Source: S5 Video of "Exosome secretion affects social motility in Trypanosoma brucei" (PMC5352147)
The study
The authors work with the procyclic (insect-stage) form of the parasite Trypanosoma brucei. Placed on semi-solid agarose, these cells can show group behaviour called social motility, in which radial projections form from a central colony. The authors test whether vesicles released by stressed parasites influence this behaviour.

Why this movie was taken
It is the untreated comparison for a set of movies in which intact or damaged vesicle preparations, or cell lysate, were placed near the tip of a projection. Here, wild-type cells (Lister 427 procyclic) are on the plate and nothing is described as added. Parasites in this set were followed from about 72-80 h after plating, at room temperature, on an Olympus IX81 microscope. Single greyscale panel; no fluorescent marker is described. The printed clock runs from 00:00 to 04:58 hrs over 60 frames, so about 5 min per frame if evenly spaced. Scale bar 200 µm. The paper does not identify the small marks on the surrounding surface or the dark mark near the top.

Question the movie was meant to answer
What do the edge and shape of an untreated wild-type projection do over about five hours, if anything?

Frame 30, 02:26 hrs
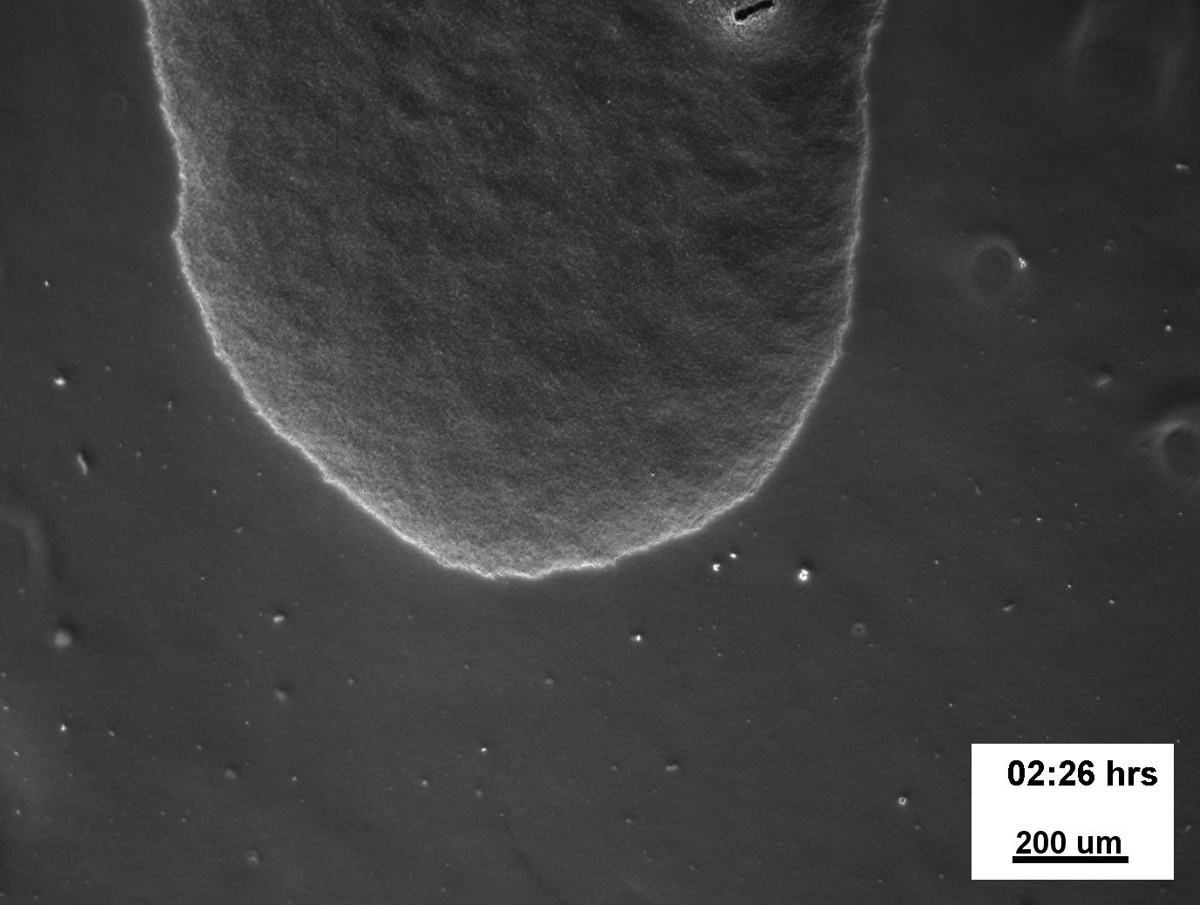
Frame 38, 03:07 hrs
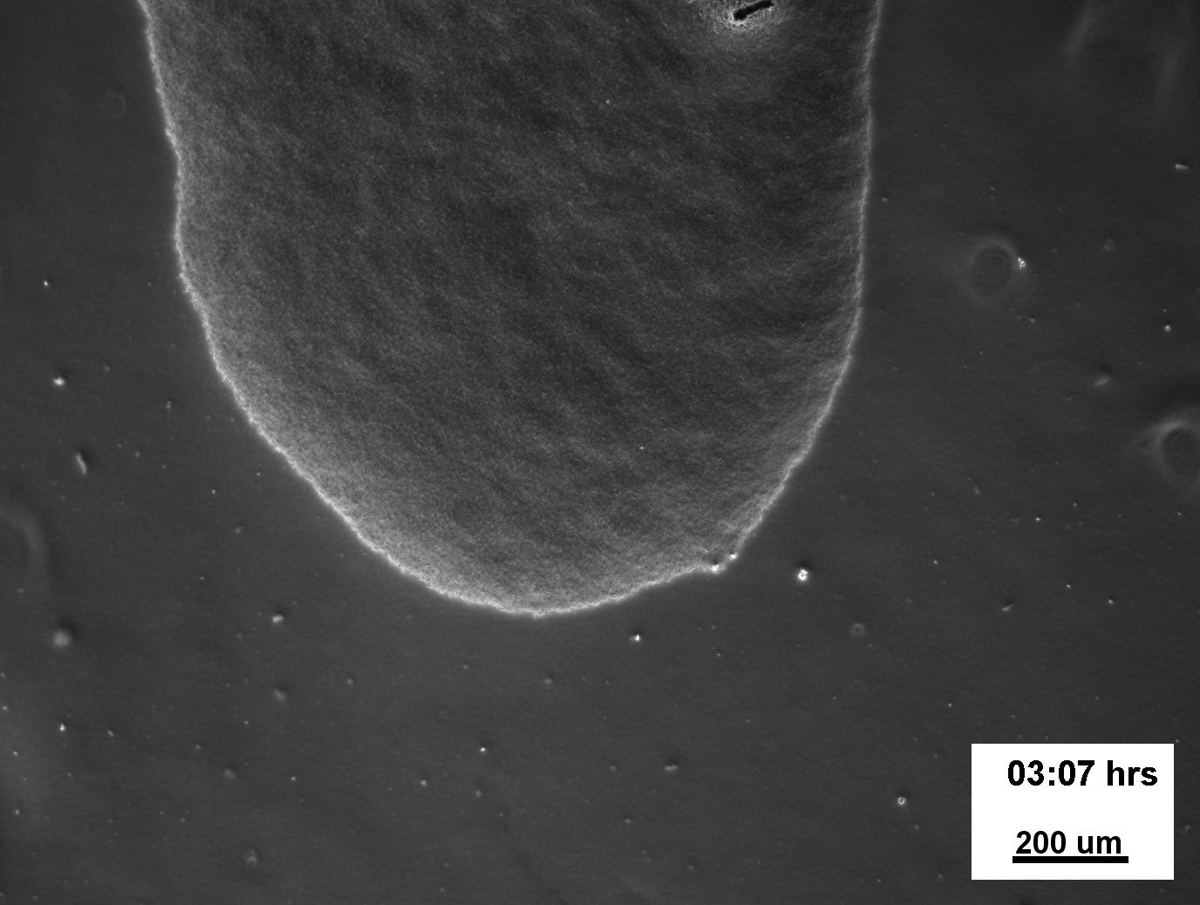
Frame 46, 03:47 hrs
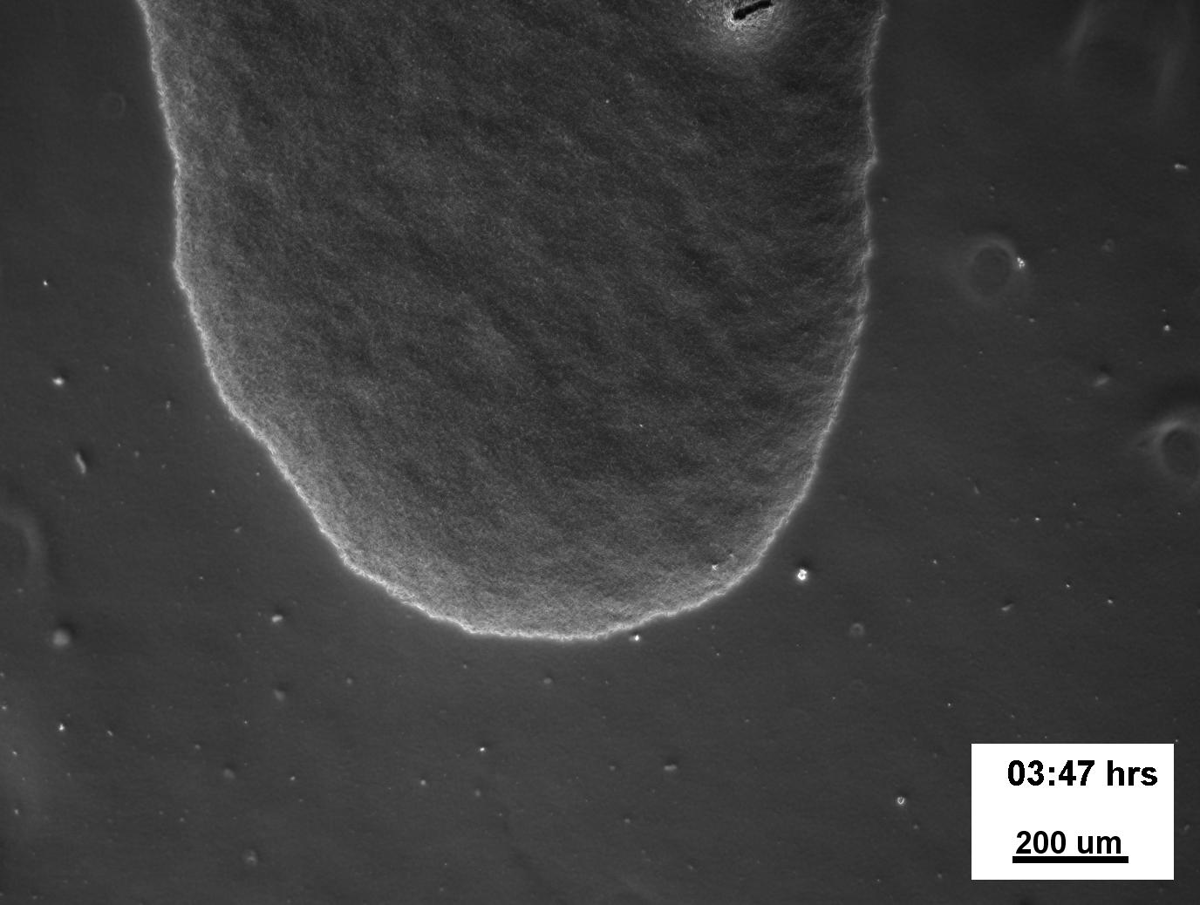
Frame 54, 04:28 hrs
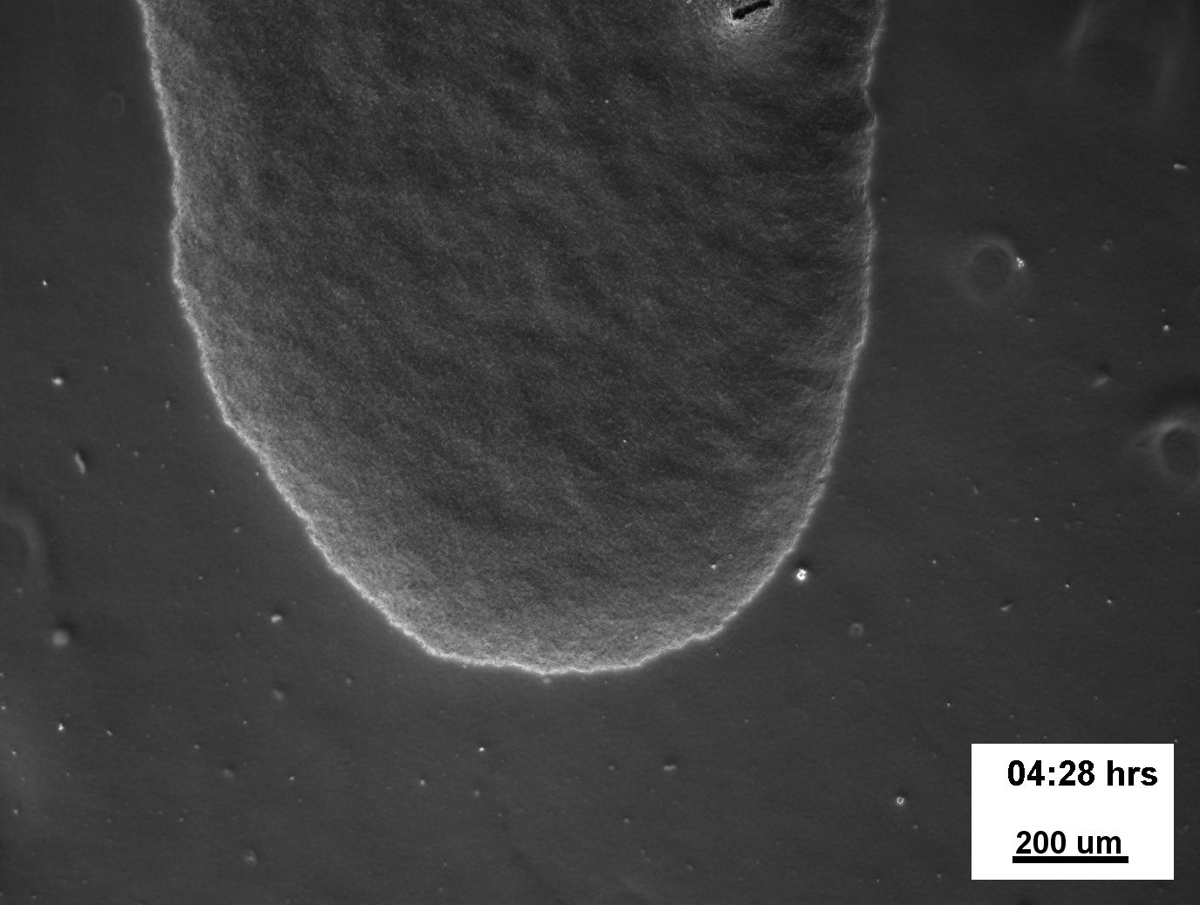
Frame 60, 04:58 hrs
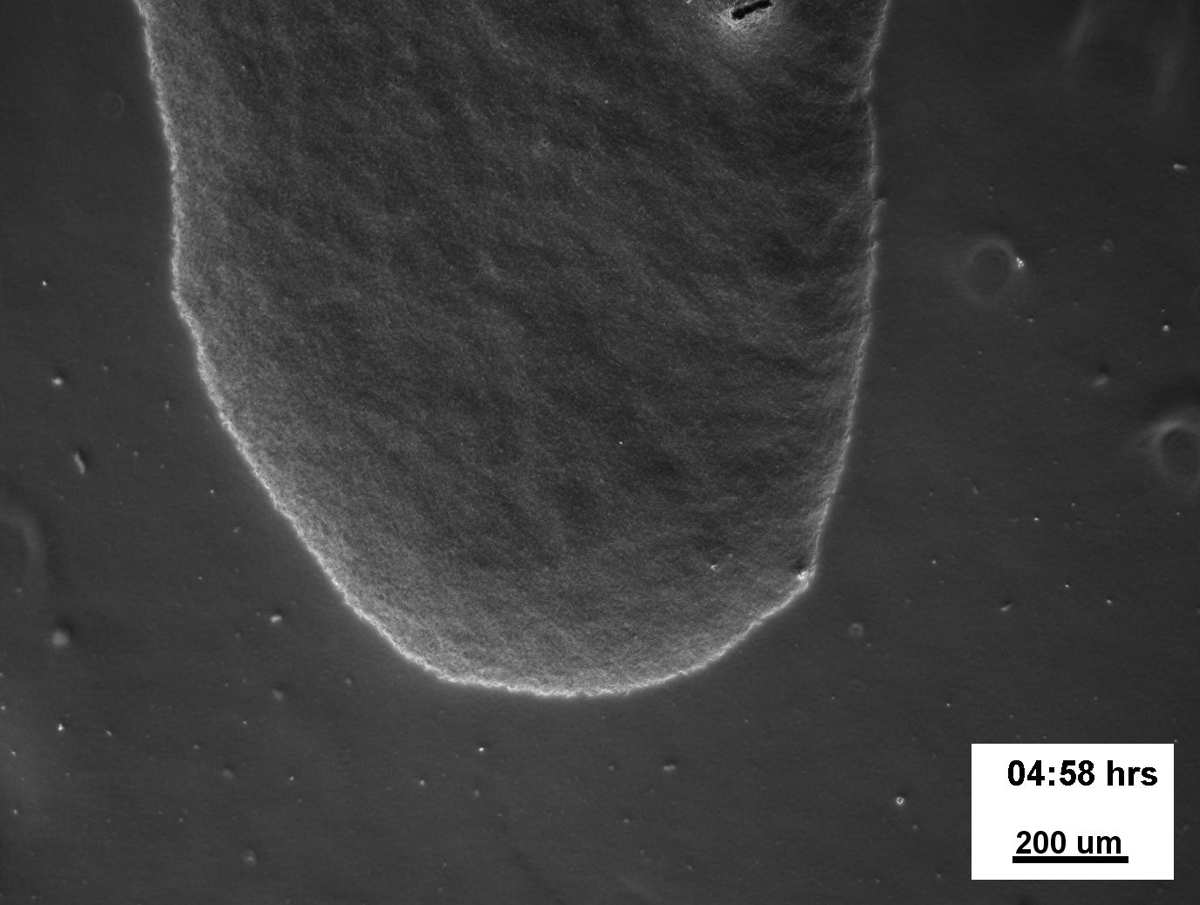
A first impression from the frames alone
The community's edge appears to speed up across the last gap before visible contact with a particle, then becomes a point held on it. Seen: at 04:28 the margin is still about 50 µm short of the particle. By 04:38 it has closed a large part of the gap, and by 04:48 it is a sharp corner on the particle with hollows on either side. The corner is still there at 04:58. The pair of marks engulfed around 02:57-03:07 shows a similar quick closing. Known: a particle on a wet gel can carry its own small meniscus, and two menisci merge abruptly. Inference: the wet region may extend beyond the visible margin as a thin precursor film or particle meniscus, so the visible edge may not be the true physical front. This matters for the study because a drop or vesicle preparation placed near a tip could deform the edge by wetting alone, without signalling. A chance local push by flagellates is the main alternative.

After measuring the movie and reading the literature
Parasite colony edge catches on surface particles
The edge of a migrating trypanosome colony keeps its usual pace until it nearly touches a bright speck on the gel, then shows a point on the speck one frame later, and in another movie a retreating edge hangs on specks in the way a liquid edge would, though nobody has tested whether liquid is the cause.

What is missing comes first. No file contains a cell-free edge, immotile cells or a fluid marker, and my two attempts at a chance level failed. Cause is therefore untested.

A projection of trypanosomes creeping over agarose looks like a crowd, but its outline may also be the rim of a puddle. The first reader saw it rush at a particle and become a point. The point is real; the long rush is not. From frame 49 to 56 the edge closes from 50 to 27 µm of the particle's centre in steps of 1-5 µm, like its flanks (second measurement). Between frames 56 and 57 it covers the last 10-15 µm to the rim and appears as a cusp with hollow flanks. That last step was read by eye because both trackers failed there.

In this movie 3 of 3 contact events with large bright particles gave a corner: the big particle, the pair together and the small one. Tracked jumps of 25-34 µm at the last two are inflated by the particles' own width. Against this, smaller bumps appear with no visible particle in frames 44, 49 and 56.

Two of five other movies agree. In S10 a projection retreats and becomes angular, with most corners on particles; two corners stay on the same two for about 2.6 h. In one event a rounded body larger than the particle remains after release and vanishes when another projection covers it. I infer a droplet, possibly with cells. In S9 one bright particle makes a corner, yet many specks beside it are crossed without one.

A liquid edge pinned by some particles is my choice, at 0.65. Recruitment by scout cells (PMC2813273) remains possible at 0.15, and chance at 0.1. A film reaching tens of micrometres ahead is disfavoured, because nothing changes until the particle is nearly touched.

The source paper's returned passages mention no pinning, and Fig 12Ca shows the angular S10 edge without comment. Figs 10 and 11 and the supplements were not opened. The nearest paper I opened already treats the colony boundary as a fluid interface held by surface tension (PMC13489481); what is left is its capture on particles, a new case of ordinary wetting. Because the paper reads signalling from retreat and crossing, wetting deserves a control, but S4 and S8 were not examined and the exosome result is not contradicted. Inert beads before live, immotile and cell-free edges, filmed every second, would decide.

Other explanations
1. Active response: scout cells touch the particle and others follow, as described for contact with other cells (PMC2813273). For: one-frame contact at 5 min cannot exclude it. Against: no earlier turn toward the particle; corners are also held in retreat (S10). 0.15. 
2. Chance push by flagellates that happens to meet a particle. For: particle-free bumps occur in S5. Against: 3 of 3 large-particle contacts are cornered, and S10 corners persist. 0.1. 
3. Image artefact: particle brightness fused with the rim gives a false jump. For: it certainly inflates the tracked steps. Against: flanks away from the particle are straight or hollow and lead to it. 0.05 as the whole explanation. 
4. Gel dents or scratches around the particle hold the edge. A topographic form of pinning, not separable here. 0.05.

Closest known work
Nearest opened: PMC13489481 (keyword passages), an agent-based T. brucei colony model that describes the boundary as a fluid-gel interface kept cohesive by surface tension and pushed outward by cells, with physical parameters not yet measured. Same: liquid edge. Left as new: corners on particles, held retreat and a body left behind; not found in those passages. 
PMC2813273 (keyword passages): scouts contact outside cells and the edge moves toward them; tips advance about 2.3 µm/min. Same: local outward move at contact. Differs: target is cells and explanation is active. 
PMC7987620 and PMC11653114 (opened): my wetting words gave no match. 
Not opened, abstracts only: PMC7426175 (attraction to E. coli), PMC6491038 (capillarity-dominated swarm spreading), PMC4616241 (water surface tension restrains Bacillus swarms). 
Contact-line pinning on defects is established physics (general knowledge).

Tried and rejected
Acceleration from 50 µm: rejected. Texture segmentation: overview only, loose at the edge. Radial tracking with particles masked: the mask makes false jumps, so contact-frame values were dropped. Straightened edge: stopped with an error after frame 56. Two null distributions: spoiled by tracking failures; the second lost the big particle altogether; no p value claimed. S10 frames 96-97: edge jumps before contact, but the neighbouring margin moves by a similar amount, so not counted. My first draft said every S10 corner sits on a particle and omitted particle-free bumps in S5; both are corrected.

